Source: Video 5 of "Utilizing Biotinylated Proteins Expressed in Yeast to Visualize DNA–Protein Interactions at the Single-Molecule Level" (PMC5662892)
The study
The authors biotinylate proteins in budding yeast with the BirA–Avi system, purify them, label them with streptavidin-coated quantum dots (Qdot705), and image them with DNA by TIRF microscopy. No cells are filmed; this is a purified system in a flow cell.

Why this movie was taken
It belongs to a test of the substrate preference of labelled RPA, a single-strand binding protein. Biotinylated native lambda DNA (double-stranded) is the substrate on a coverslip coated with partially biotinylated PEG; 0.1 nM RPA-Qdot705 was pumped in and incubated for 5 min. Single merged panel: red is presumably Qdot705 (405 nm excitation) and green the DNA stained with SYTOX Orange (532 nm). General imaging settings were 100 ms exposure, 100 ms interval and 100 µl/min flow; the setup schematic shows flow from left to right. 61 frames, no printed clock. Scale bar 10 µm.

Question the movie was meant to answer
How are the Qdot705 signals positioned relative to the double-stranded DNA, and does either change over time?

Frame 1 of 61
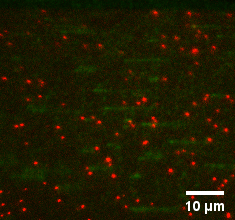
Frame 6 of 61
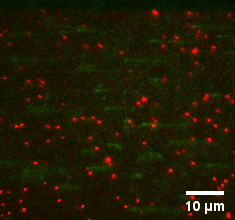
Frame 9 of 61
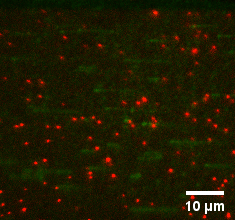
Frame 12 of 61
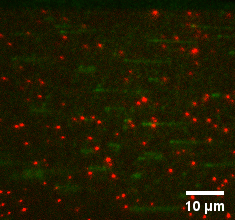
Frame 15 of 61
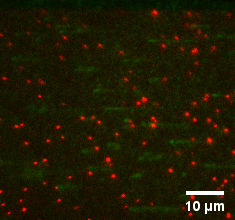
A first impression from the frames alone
The merge appears rotated as well as shifted, so its RPA–DNA overlaps are not real coordinates. Seen: faint DNA-like light in the Qdot channel reproduces the DNA pattern and its fluctuations, but about 6° rotated and 2–9 µm away (measured in the notes). Inference: bleed-through shows where DNA lies in Qdot coordinates, so overlaps in the merge, such as the central cluster on a duplex or spots at upstream ends, are misleading. After alignment about 10% of spots lie within 0.5 µm of DNA, close to chance. This changes the answer to the movie's own question and could affect other merges made with the same settings.

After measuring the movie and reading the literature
One colour was rotated six degrees before merging
In this control movie the DNA colour had been turned by 6° in software and the protein colour had not, so apparent protein-on-DNA overlaps are misplaced by micrometres; after correction RPA spots lie on double-stranded DNA no more often than chance.

The movie is a negative control: RPA, a single-strand binding protein, should not decorate double-stranded lambda DNA. Two tests remain undone: no bead image or raw stack exists here, so the shared coordinates of leak and Qdots are inferred.

With bright Qdots masked, the red channel holds a dim copy of the DNA. It does not match green as merged (r = -0.02) but matches at r = 0.70 after a 6.07° turn and a shift of about 10 by 18 pixels; all eight sub-fits agree within 6.0-6.2°. In 18 of 19 molecules the copy fluctuates with its own DNA in the same frame. In the merge, DNA is 1-9 µm, typically 6 µm, from where the Qdot image places it.

The cause shows in the noise. Rotating an image in software smooths camera noise in a lattice whose spacing encodes the angle. Green in S5 carries a 6.0° lattice with the sign of a clockwise turn; red does not, nor does green in S4. Simulated 5.5, 6.0 and 6.5° turns are distinguishable. That the authors wanted level DNA is my inference.

After alignment 10 of 94 spots lie within 0.5 µm of DNA, against 8.6% by chance (p = 0.46). The same measure finds 40 of 48 and 87 of 108 ORC spots on DNA, so it can detect binding. DNA-bound ORC spots jitter by 0.37-0.39 pixel along the flow, RPA spots away from DNA by 0.12. One result goes the other way: the eight measurable RPA spots near DNA jitter a little more (0.18; p = 0.09), and seven of eight exceed brightness-matched spots. Leak under the spot or one or two bound molecules could explain this; numbers are too small to decide. The paper's conclusion of no general binding stands, and its argument, that Qdots do not move with DNA (Fig. S3 legend), does not need registration.

The first reader's wider worry fails in both merges tested: Videos 8 and 14 are registered at 0° and zero shift, by spots and by leak, though along-flow precision is only about a pixel. Other ORC merges were not opened, so nothing is claimed for them or for the Fig. 5 maps.

The paper describes no alignment step, and Fig. S3 prints, by eye, the same merge. Channel misregistration is a familiar problem (RegiSTORM). This is a real presentation error in one control movie, useful to anyone re-using it, and not new biology.

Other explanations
(a) Optical rotation in the beam splitter: explains 6° but not a 6° interpolation lattice only in green; 0.02. (b) Chance, noise or compression: against r = 0.70, 8/8 sub-fits, 18/19 co-fluctuating molecules; <0.01. (c) Red streaks are RPA-Qdots coating DNA: they follow stained DNA frame by frame only after the transform; not separated spectrally, but the coordinate conclusion would be the same because both lie in the red image; 0.01. (d) Merge already registered: r = -0.02, red noise unrotated; <0.01. (e) Leak is a ghost reflection displaced from Qdot coordinates: its angle would have to equal by coincidence the 6.0° in the noise, though an extra translation alone is not excluded without beads; 0.02. (f) The bad merge hides some real RPA binding to dsDNA: coincidence is at chance (10/94), but 7 of 8 near-DNA spots jitter more than brightness-matched ones (p = 0.09 for the group), which leak under the spot could also cause; 0.1 for a few spots, 0.02 for widespread binding.

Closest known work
PMC10242778 (RegiSTORM; opened, passages): channel misalignment, including a rotational part, spoils two-colour localisation and is corrected with fiducials by a rigid transform. Same: rotation plus shift between channels. Different: sub-micrometre drift in sequential STORM, not micrometres from rotating one channel in software. PMC9584609, PMC7708945 (not opened): dual-colour single-molecule colocalisation. PMC5662892 (source, opened): prints the merge without comment. What is left as new: only the error in this one movie and its diagnosis from leak and noise; no new biology. Searches for closer cases found none.

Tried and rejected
Identity merge, wrong lags, shifts and angles. Optical rotation alone. Same error in the ORC merges: 40/48 (Video8) and 87/108 (Video14) spots are within 0.5 µm of DNA at zero transform, against 6.5% and 10.8% by chance, falling at ±1° and mostly at ±1 px across the DNA. That test is weak ALONG the DNA (0.83-0.81 from 0 to +4 px in Video8), so leak registration was added: best shift (0, 0) in both, nearly flat to ±1 px along flow. The noise-lattice test in 21-frame ORC movies gave no clear pair and is not relied on. My earlier claim that near-DNA RPA spots are as still as the others was withdrawn after a check.

